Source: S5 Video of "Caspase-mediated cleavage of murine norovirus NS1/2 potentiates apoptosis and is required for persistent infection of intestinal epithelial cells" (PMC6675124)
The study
The authors compare murine norovirus strains, including mutants in the viral NS1/2 protein, in mice and in cultured myeloid and intestinal epithelial cells, and measure infection, spread and the state of the host cells.

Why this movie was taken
It is the drug-treated control in a live-imaging set whose other movies show mock-infected or virus-infected cultures. The cells are M2C-CD300lf, a mouse colonic epithelial line transduced with the norovirus receptor CD300lf, grown in a 96-well plate and treated with 1 µM staurosporine, without virus. IncuCyte phase contrast (grey) is overlaid with Annexin V Green (binds phosphatidylserine exposed on the cell surface) and Cytotox Red (enters cells whose membrane is permeable). Single panel, 10x objective, one image every 30 min; the printed clock runs from day 0, 0:00 to day 2, 16:00 (64 h). Whether 0:00 is the exact moment of drug addition is not stated. Scale bar 300 µm; printed field size 1.70 x 1.27 mm.

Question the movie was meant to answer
Do cell cover, cell shape, and green and red staining change over time under staurosporine, and if so when and in which cells?

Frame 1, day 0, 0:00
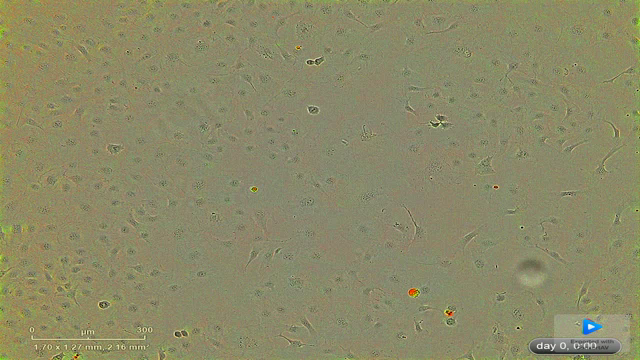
These mouse colonic epithelial cells are attached and spread over the plate, and nearly all still keep their plasma membranes intact and their lipids in the normal arrangement. A living cell holds phosphatidylserine on the inner membrane leaflet with ATP-driven flippases, so Annexin V has nothing to bind and Cytotox stays out. Staurosporine inhibits many kinases; in other cell types it loosens actin and adhesions, then triggers mitochondrial, caspase-driven apoptosis. Caspases inactivate flippases and activate a scramblase, exposing phosphatidylserine; with no phagocytes to clear them, dying cells later become leaky. The expected order is therefore shape change, Annexin V, then Cytotox. With no virus present, the CD300lf receptor should play no part in any death.

Most cells are so thin that little more than their stippled nuclei shows, the spots probably being nucleoli. They crowd more densely on one side of the field; on the sparser side, more are spindle-shaped with long processes. That could be ordinary migration into free space or early drug-induced retraction, since the time of dosing is unknown. A few rounded cells may be dividing or detaching. Only a handful of compact bodies carry Annexin V or Cytotox signal, probably background death; the diffuse haze along the dense edge does not follow cells and is likely uneven background.

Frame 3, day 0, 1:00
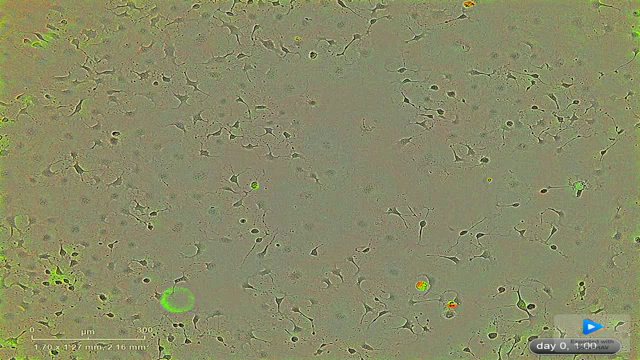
The epithelial cells are losing their spread shape well before most show membrane signs of death. Within 30 min, scattered cells pull in their thin margins, and by 1:00 many are small dark bodies with branched, beaded processes, while flat cells with stippled nuclei persist among them. Broad kinase inhibition probably dissolves stress fibres and weakens adhesions, so the cytoplasm collapses around processes that are still anchored and perhaps held out by microtubules; in a breast epithelial line, a lower dose disrupts F-actin and shrinks focal contacts within 3 h (PMC2717979), but actin is not labelled here. This speed favours a direct effect on the cytoskeleton over caspase cleavage, though caspases could already be active in some cells.

Annexin V-channel signal appears within a tight group of retracting cells in the dense region by 0:30 and brightens by 1:00, but it fills the gap between the dark bodies instead of outlining them, so it may be shed membrane or background and does not yet show that these cells are dying. Most retracted cells lack Annexin V and Cytotox stays rare, so shape change leads. The large Annexin ring is wider than the neighbouring cell bodies and may be an out-of-focus floating object.

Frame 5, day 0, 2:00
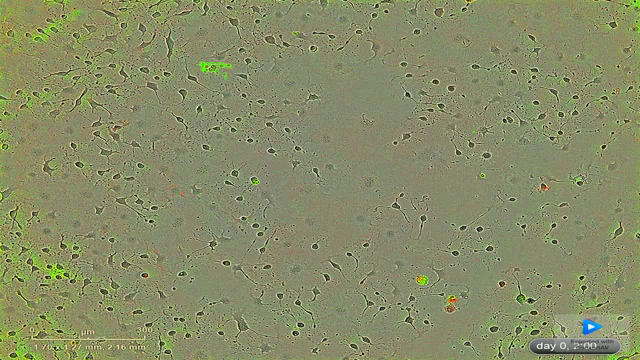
The epithelial cells move on from arborised collapse to compaction. Many branched bodies have become small, dense ovals with one or two thin tails, ringed by dots that are probably remnants of beaded processes. More flat cells have also pulled in, so fewer stippled nuclei remain. As adhesions fail, residual cortical tension could round the cell body; early apoptotic water loss may add to this, but phase contrast cannot separate the two.

Membrane changes still lag. Most compact cells lack both dyes, so phosphatidylserine is probably still mostly inward and the membrane sealed. The dense-region Annexin V group persists, but its signal still lies largely between dark bodies, so it may mark shed or thinned membrane, or background, more than the bodies themselves. By 1:30 Cytotox has strengthened in two compact cells, isolated early permeabilisation. The Annexin ring is gone by 1:30, supporting a floating object. In the dense half a cell that was still pale and flat at 1:30 carries Annexin V over its drawn-in body at 2:00; the signal needs to persist before it counts as cell death.

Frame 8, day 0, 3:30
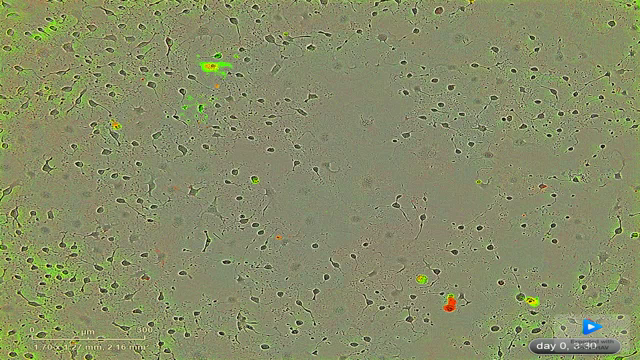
A small minority of the epithelial cells now passes from phosphatidylserine exposure to membrane rupture, while most stay compact and unstained. The dense-half cell that first showed Annexin V at 2:00 has a bright Cytotox core by 2:30, so in this cell the two steps lie within about 30 min of each other, and the whole path from flat cell to leaky body took about an hour. That could be apoptosis with very quick secondary leakage, or membrane failure by another route; dye timing cannot prove caspase involvement. A nearby cell shows Annexin V at 3:00 and both dyes by 3:30, but faint Cytotox-like specks were already there, so its order is less certain.

Just below this first dying group, Annexin V builds from 2:30 on a compact body and the dots around it, suggesting that the beaded remnants also expose phosphatidylserine. In the sparse half, a round body next to one that was already dye-positive at 0:00 fills with Cytotox at 2:30 with little Annexin V. The retracted group whose gap has carried Annexin signal since 0:30 still has no Cytotox-positive body, so that signal has not led to rupture.

Shape change is slowing: some remaining flat cells still retract, and a few stippled nuclei persist. Cells evidently cross the death threshold individually, one within an hour of collapsing and most much later, if at all so far.

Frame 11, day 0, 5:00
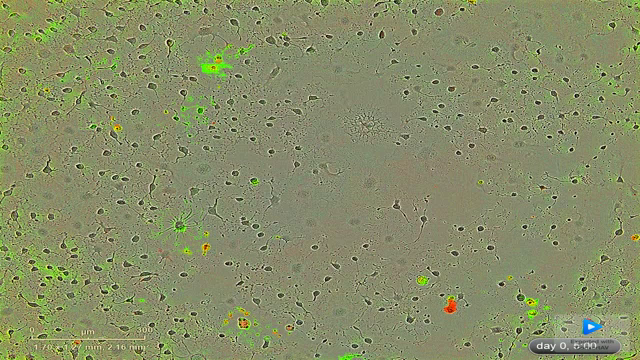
The remaining flat epithelial cells are now collapsing, and some go straight on to membrane death. One spread cell in the denser half draws into a starburst by 4:30, its cytoplasm pulled to the centre around radial processes that are probably retraction fibres. It already carries a spot of Annexin V, and by 5:00 Annexin V rims the body and dots the surrounding beads. A flat cell in the sparse region forms a similar starburst by 5:00 without Annexin V, so collapse alone does not expose phosphatidylserine.

Rupture can also follow quickly. A branched cell near the scale bar is outlined by Annexin V at 4:30 and has a Cytotox core by 5:00. An elongated cell breaks into compact pieces carrying both dyes by 4:30, too fast to order at this sampling. The first dying group gains a second Cytotox core.

Most early-compacted cells remain unstained. Perhaps late-spreading cells reach caspase activation while still attached, but that is a guess.

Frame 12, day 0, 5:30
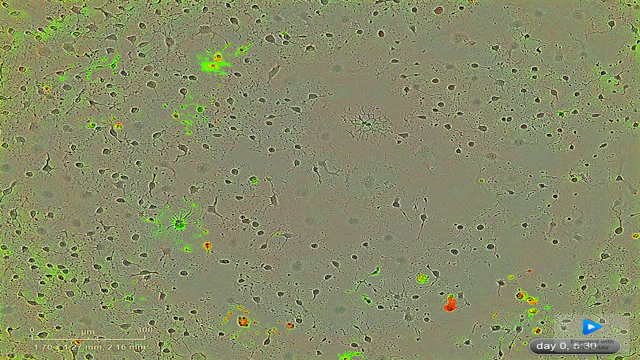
Phosphatidylserine exposure is spreading cell by cell, and the delay to rupture varies widely. In the denser half, the starburst cell's Annexin V brightens around the body and extends along its radial processes, so the retraction fibres probably still share its plasma membrane and lose lipid asymmetry with it. It has no Cytotox core, so its membrane still seems sealed.

Below the first dying group, a compact cell with faint Annexin V at 5:00 takes up Cytotox by 5:30, while its neighbour remains Annexin V-positive without clear rupture. A compact body in the cluster near the clock also gains Cytotox. Already compacted cells are therefore dying too, which weakens my guess that late-spreading cells are favoured.

The sparse-region starburst thins into a dark, branched skeleton around a small centre, still without Annexin V, while an elongated cell and its neighbour in the lower field become Annexin V-positive. Cell-to-cell differences in mitochondrial commitment could explain this asynchrony, but neither dye tests that. Most compact cells remain unstained.

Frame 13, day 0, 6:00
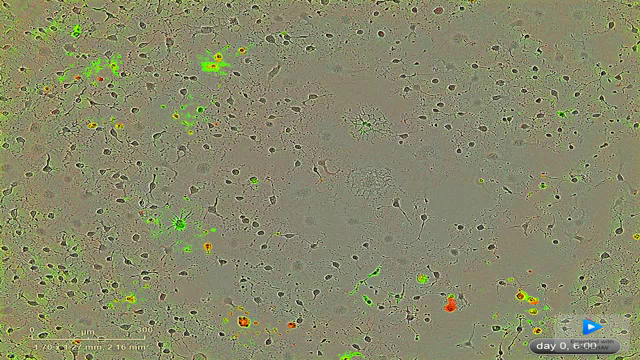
Several epithelial cells that had already exposed phosphatidylserine now lose their membrane seal, so rupture is catching up with the first step. In the denser half, Annexin V-positive bodies beside the first dying group, in the patch toward the clock-opposite corner and just above the starburst cell all gain Cytotox cores within 30 min. Sealing must still fail cell by cell, because the Annexin V-bright starburst and the compact cell below the first group remain without Cytotox. Two bodies beside that corner patch take up Cytotox with little Annexin V of their own, so their two steps were either under 30 min apart or in a different order.

The sparse-region starburst now shows Annexin V at its centre, about an hour after collapsing; this delay suggests that its lipid scrambling follows cytoskeletal failure. Just below it, a flat cell's thin cytoplasm breaks into a fine network without Annexin V, probably the start of the same collapse. Most compact cells remain unstained.

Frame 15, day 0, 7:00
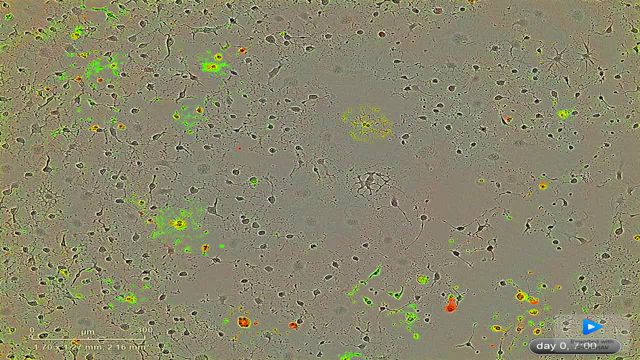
The two starbursts now lose membrane integrity at different delays. In the sparse region, Annexin V spreads from the centre along the processes by 6:30, and Cytotox appears across centre and outer beads by 7:00, about an hour after Annexin V first appeared. The dye's reach suggests that leaky processes hold stainable RNA, though signal overlap could contribute. The denser-half starburst gains its Cytotox core only now, about two hours after Annexin V.

The networked flat cell contracts into a thick, branched skeleton by 6:30, as expected, and stays unstained. Two more unstained starbursts appear in the upper sparse region by 7:00. A far-side compact cell that took up some Cytotox from 1:00 and lost it again by 5:30 shows Annexin V from 6:00 and both dyes by 7:00; its early uptake may have been a partial leak that resealed, so weak early Cytotox need not mean final rupture.

In the lower field, several unstained compact cells become branched or two-tailed again, so compaction was not simply one-way, as I implied. They probably remain alive and are extending processes; staurosporine induces neurite outgrowth in neuron-like PC12 cells, though at lower, nanomolar doses (PMC6976854).

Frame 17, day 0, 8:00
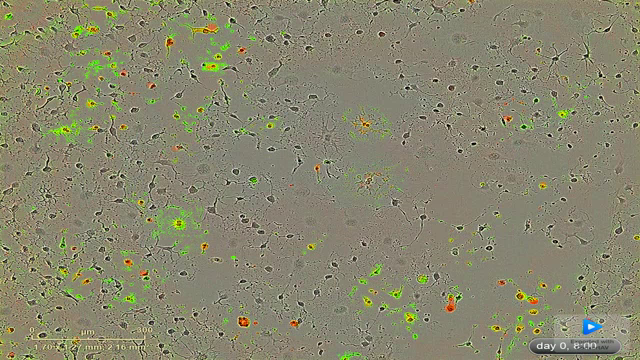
The epithelial cells are dying at a faster rate, and the gap between lipid scrambling and rupture is often shorter than one or two frames. The networked flat cell's skeleton stays essentially unstained until 7:30, then by 8:00 has a Cytotox-positive centre within a halo of Annexin V-positive beads, about two hours after it began to collapse. In the denser half, a branched cell's Annexin V strengthens by 7:30 and a Cytotox core follows by 8:00. A spindle near the upper edge gains both dyes by 7:30, and several compact cells further down take up Cytotox with little Annexin V.

Collapse still does not fix the time of death: the paired upper starbursts remain unstained, while a flat cell beside the first sparse-region starburst newly retracts into fine rays, also unstained. That older starburst's outer beads lose their Cytotox signal but keep Annexin V as its centre brightens. My idea of RNA in leaky processes therefore holds only transiently, if at all; the lasting Cytotox signal is probably nuclear DNA.

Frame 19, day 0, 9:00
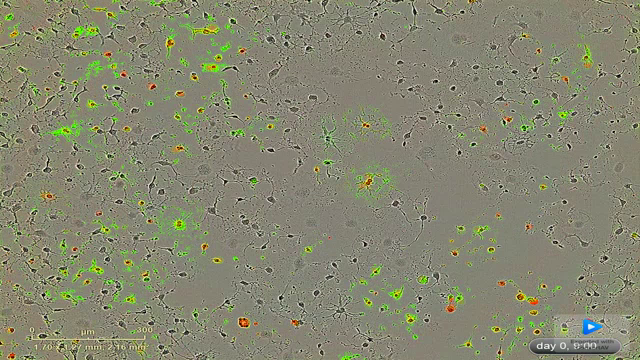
The late-spreading epithelial cells keep repeating the same sequence: collapse, lipid scrambling, then leakage. The rayed cell beside the first sparse-region starburst thickens by 8:30 with faint Annexin V, which runs along its processes by 9:00, still without a Cytotox core. The previously networked cell leaks further: Cytotox extends along its inner branches at 8:30, then narrows to a two-part centre by 9:00 while Annexin V brightens around it. The older starburst did the same, so brief cytoplasmic staining looks real, perhaps stainable RNA that washes out or degrades while nuclear DNA stays. The paired centres could be nuclear fragments or two nuclei.

One of the paired upper starbursts, unstained since 7:00, gains Annexin V by 8:30 and Cytotox by 9:00. Compact cells in the lower sparse region also become Annexin V-positive, but a dense-half starburst takes up Cytotox with little Annexin V. Another flat cell in the lower field collapses unstained by 8:30.

Process regrowth continues among unstained cells: between the two halves, a body that had stayed round from 4:00 to 8:00 puts out arms on both sides by 9:00. Extending new processes after hours of compaction suggests a working cytoskeleton and membrane supply in these cells.

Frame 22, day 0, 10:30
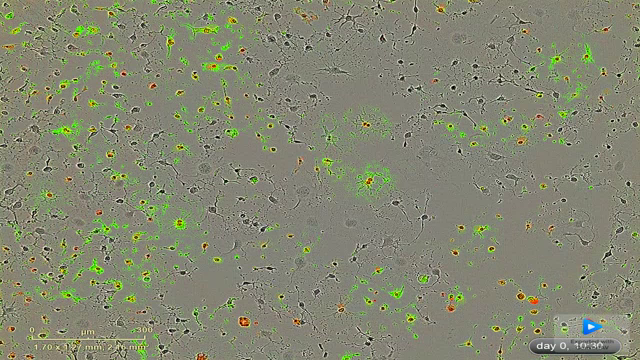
The compact epithelial cells are now crossing into lipid scrambling and rupture in larger numbers, especially in the lower dense half. One is ringed by Annexin V at 9:30 and has a Cytotox core by 10:00. A neighbouring Annexin V-positive pair also becomes leaky by 10:00.

The dense-half starburst that took up Cytotox with little Annexin V now gains a beaded Annexin V halo from 9:30. Rupture probably let Annexin V reach phosphatidylserine on the inner leaflet, so late Annexin brightening, as in the older sparse-region starbursts, need not mean more scrambling, a possibility my notes left out.

The second paired upper starburst gains a Cytotox core by 9:30, and the lower-field cell that collapsed by 8:30 has one by 10:30. The rayed cell shows no core, so it may remain sealed at least 1.5 h after Annexin V spread along its processes. Another flat cell in the upper middle retracts into a bristled spindle by 10:00, still unstained, and a few stippled nuclei remain.

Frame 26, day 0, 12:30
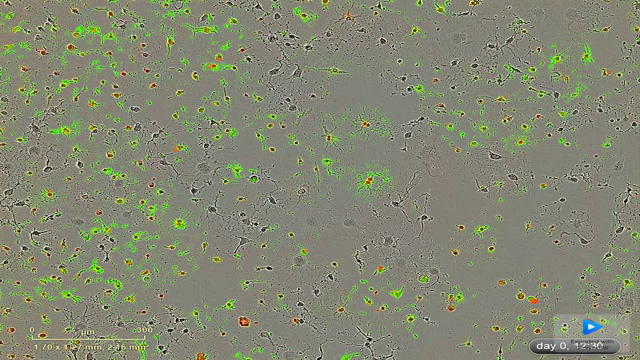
The epithelial cells are still dying one at a time, and the last flat ones keep entering the sequence at widely different speeds. The rayed cell, sealed for about two hours after Annexin V spread along its processes, has a faint Cytotox core at 11:00 that strengthens afterwards. The bristled spindle exposes phosphatidylserine by 11:00, about an hour after collapsing, and shows at most a faint centre at 12:30. A starburst near the upper edge, unstained since it formed at 9:00, takes up Cytotox by 12:30 with little Annexin V. In the dense half, a flat cell breaks into a network by 11:30 and has a faint Cytotox-positive centre by 12:30 with little Annexin V; a flat cell beside the older sparse-region starbursts does the same. Rupture can therefore follow collapse within about an hour.

Yet many branched cells stay unstained, and in the sparse region one extends longer processes by 11:30. They probably still have working flippases and mitochondria, so cytoskeletal disruption alone is not lethal on this timescale. A new unstained starburst near the scale bar and a few persisting stippled nuclei show that even collapse is not yet complete.

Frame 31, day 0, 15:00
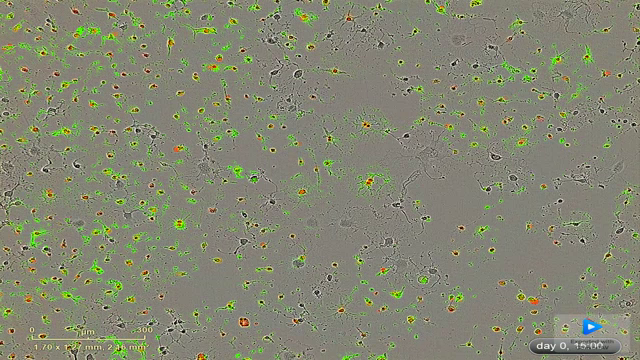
The epithelial cells keep dying asynchronously, but the branched, unstained population is not permanently protected. In the dense half, a branched cell that was unstained at 12:30 carries strong Annexin V by 13:30, so looking intact for hours after losing its spread shape only meant that it had not yet committed to death. Nearby branched cells still exclude both dyes while remodelling: one tail curls into a hook and other processes gather into an arch by 14:00. This is probably active microtubule and membrane rearrangement, though contraction could also bend them.

The bristled spindle has a Cytotox core by 13:00, about two hours after exposing phosphatidylserine. The flat cell that broke into a network beside the older sparse-region starbursts contracts to a strong Cytotox core with a weak Annexin V halo by about 13:30, some two hours after collapsing.

The last flat cells also collapse at different rates. One dense-half cell draws into an angular body over about two hours, while two sparse-region cells form unstained starbursts by 15:00. Cytoskeletal failure can therefore be delayed by over 12 h, suggesting cell-to-cell differences in adhesion or drug sensitivity.

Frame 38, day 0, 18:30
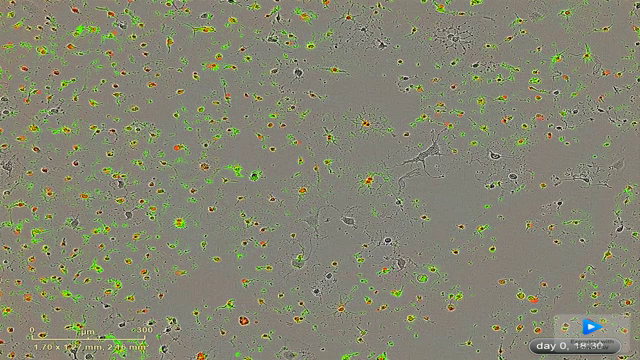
The branched epithelial cells that had excluded both dyes for most of the day are now losing their processes and dying. In the dense half, the two hooked cells pull their tails in by about 16:00, and by 17:00 to 18:30 their compact bodies take up Cytotox with little Annexin V. Much of the nearby branched network disappears too, so the earlier remodelling gave no lasting protection. Perhaps the microtubules holding out the processes fail as the cells commit to death. Weak Annexin V may mean a brief exposure step between images, a more direct rupture, or simply little membrane left to label.

Late-collapsing cells take divergent paths. One upper sparse-region starburst of about 15:00 gains Annexin V by 16:30 and a Cytotox core by 17:30, and a large dense-half flat cell draws in at 16:00 and takes up Cytotox by 18:00. By contrast, the central sparse-region starburst contracts into a thick branched skeleton by 17:00 and is still unstained at 18:30, as is a flat cell near the upper edge that becomes a rayed starburst by 17:30. Collapse thus leads to leakage within about two hours in some cells, while others apparently still keep their lipids sorted and their membranes sealed.

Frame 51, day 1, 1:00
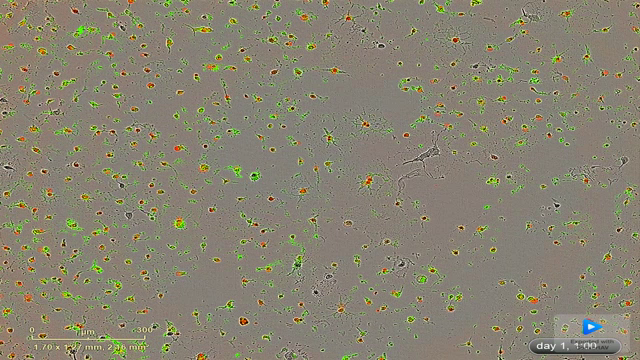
Most of the remaining late-collapsing epithelial cells now die within hours, leaving few that still exclude both dyes. In the central lower field, a flat cell draws into a dark, three-armed body by 20:30, shrinks by 22:00, and carries Annexin V with a small Cytotox-positive centre by 23:00. Its oval neighbour takes another route: it rounds up by 22:00, pales by 0:00 and shows only weak staining at 1:00. The paling could mean that cytoplasm leaks out or the body flattens; phase contrast cannot decide.

The rayed starburst near the upper edge has a Cytotox core by 20:30, about three hours after collapsing, a branched cell on the far sparse side gains one by 0:00, and the bristled dense-half cell is strongly Annexin V-positive by 1:00, so all three only postponed death.

The central skeleton is one of a handful of exceptions, with a pale, lacy cell near the upper edge and a small tailed cell on the far sparse side. It slims and then barely changes, still unstained about ten hours after collapsing, while nearby corpses stain strongly. Its membrane is therefore probably sealed and its lipids still sorted, perhaps because mitochondrial commitment is delayed or blocked.

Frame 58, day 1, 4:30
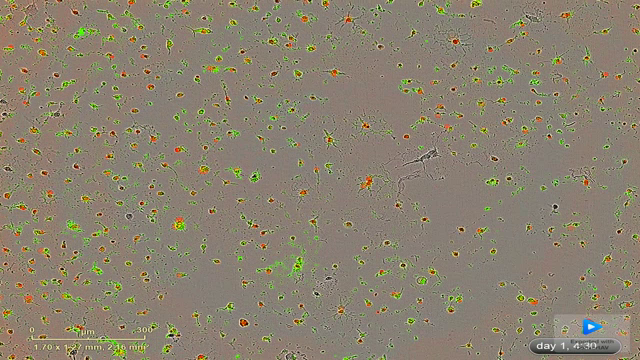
Most of the culture is now stable corpses, and the remaining change comes from the last few late-dying cells. In the lower sparse region, an unstained cell with a thin, lacy margin contracts to a dark, rounded body by 1:30 and shrinks further by 2:00. It is a small dye-positive remnant by 3:00, so its final compaction and death take about two hours. To its left, a dark body already edged with Annexin V pales by 2:00, and Annexin V spreads over the surrounding web of debris. It probably ruptured, losing cytoplasm and exposing its inner leaflet, though shed membrane could also account for the web. On the far sparse side, a pale tailed cell shrinks to a small body between 1:30 and 2:30, while its small tailed neighbour rounds up unstained.

Corpses keep changing too. In two older starbursts the Cytotox patch roughly doubles in area and bulges past the dark body, and the far-side branched cell brightens further. Nuclear DNA is probably loosening or spilling out through the broken membrane, which would expose more of it to dye.

The central skeleton thins slightly but still excludes both dyes, so its membrane probably remains sealed; this does not prove it is metabolically active.

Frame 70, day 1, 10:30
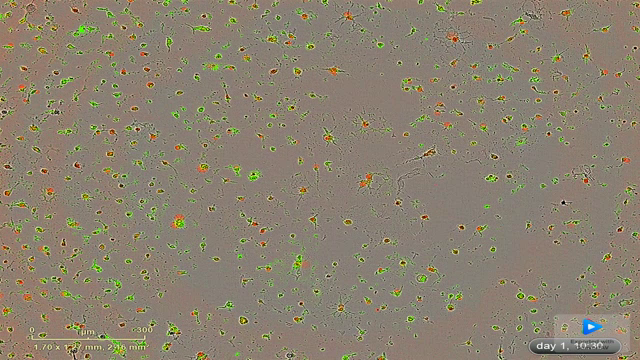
Some of the last holdout epithelial cells now give way. The central skeleton, unstained for more than 15 h, contracts further by 6:30, withdraws much of its branching, stains faintly by 8:00 and carries clear Cytotox by 8:30, so its membrane has failed. Its long exclusion of both dyes was a delay, not survival, and final shrinkage again precedes staining. In the dense half, a rounded unstained cell shrinks at 7:00 and gains an Annexin V rim by 7:30 that is strong by 10:30; it stays attached as a small dying body.

Two cells still exclude both dyes. The lacy cell near the upper edge keeps its pale body and branched margin. On the far sparse side, the small rounded cell shifts by about 25 µm between 6:00 and 6:30 and is then held by thin strands, so it may still be contractile and alive, although a tethered body could also be dragged passively.

Most corpses stay put and keep their Annexin V, while Cytotox begins to fade in several, including the branched far-side cell. Nuclear DNA is perhaps being degraded or lost through leaky membranes, though dye bleaching could contribute; weak Cytotox this late therefore does not mean an intact cell. The Annexin V web in the lower field also thins, probably as membrane debris disperses.

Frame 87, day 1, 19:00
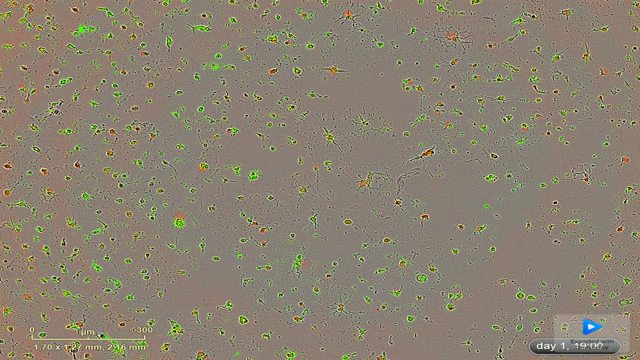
The culture now consists almost entirely of corpses whose nuclear signal decays while their membranes stay labelled. Cytotox fades gradually in many bodies, including several sparse-region starbursts, whereas Annexin V persists on bodies and fragments, so phosphatidylserine-bearing membrane outlasts the stainable nucleic acid. DNA breakdown by nucleases or loss through leaky membranes probably contributes. The central skeleton does the opposite: its Cytotox keeps strengthening through 19:00. Because a newly leaky nucleus still stains, general dye exhaustion or dimming of the red channel is an unlikely cause of the fading elsewhere, although bleaching of dye bound for many hours remains possible.

The last unstained cells also fail. The lacy cell near the upper edge pulls in and darkens from 12:00 and is a small tailed body by 14:30, a collapse about a day and a half into the recording. The small rounded far-side cell lets go of its strands, moves back about 20 µm by 13:30, then stays fixed and shrinks, still without clear staining. In the dense half, a dark body within a branched web shows little of either dye, and an Annexin V-positive corpse next to it is drawn against it by 19:00, so the strands between them may still be shortening. No cells respread into the bare areas, so there is no sign of recovery.

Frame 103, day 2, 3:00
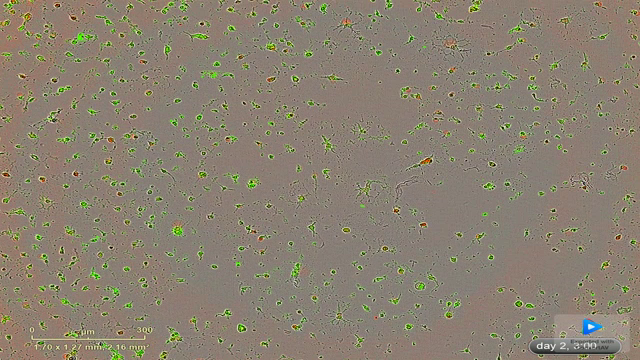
The culture has almost stopped responding as living cells and now changes mainly as corpses decay. Most bodies, tails and beaded rays hold their shape and attachment for eight hours, with no process growth or respreading, so the remaining branches are probably inert remnants stuck to the plate. The last collapsed cells complete the sequence weakly: the upper-edge cell shows faint Cytotox from about 20:30, and the small far-side body gains weak Annexin V by about 23:00 without Cytotox, perhaps because little membrane or DNA is left to label.

Cytotox keeps fading while Annexin V persists. One sparse-region starburst that ruptured on day 0 loses most of its Cytotox centre by about 23:00 and is marked mainly by Annexin V at 3:00. The bristled spindle fades similarly, whereas the late-rupturing central skeleton keeps a clear Cytotox core. Fading may therefore follow time since rupture, as expected if nucleases gradually destroy DNA or it leaks out, but cumulative bleaching would give the same order. Several compact dense-half bodies also retain Cytotox, so the rate differs between corpses.

The dark body in the dense-half web changes little, with Annexin V mainly on the corpse pressed against it. It is probably a poorly staining corpse, though a sealed, inactive cell is not excluded.

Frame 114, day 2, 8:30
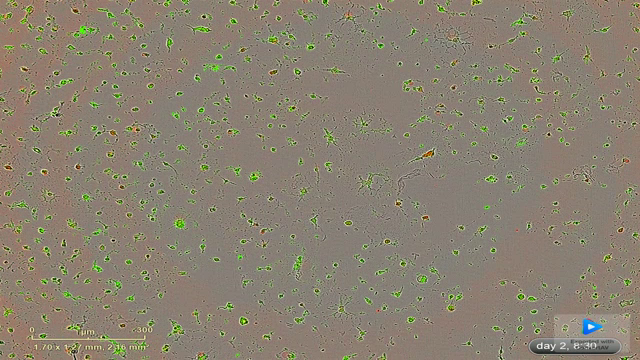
The corpses barely change over these five and a half hours. Bodies, tails and rayed remnants in both halves stay attached and in place, and no cell newly collapses, respreads or extends a process. With no living cytoskeleton or membrane repair evident, what remains is probably slow chemical decay.

Cytotox declines a little further in corpses that ruptured on day 0. The large rayed starburst near the upper edge of the sparse region keeps only a faint centre, with its outline unchanged. The tapered corpse left by the central skeleton, which ruptured only about a day ago, does not dim. Nuclear DNA can thus become less stainable without the body falling apart, as expected if nucleases act inside a persistent shell, though bleaching or dye loss fits equally well. Some compact dense-half bodies still hold clear Cytotox.

Annexin V remains on most bodies, including the bright rayed one in the dense half, and the small far-side body's label deepens slightly. Phosphatidylserine-bearing membrane is therefore still present, but this late it marks dead membrane more than newly started apoptosis.

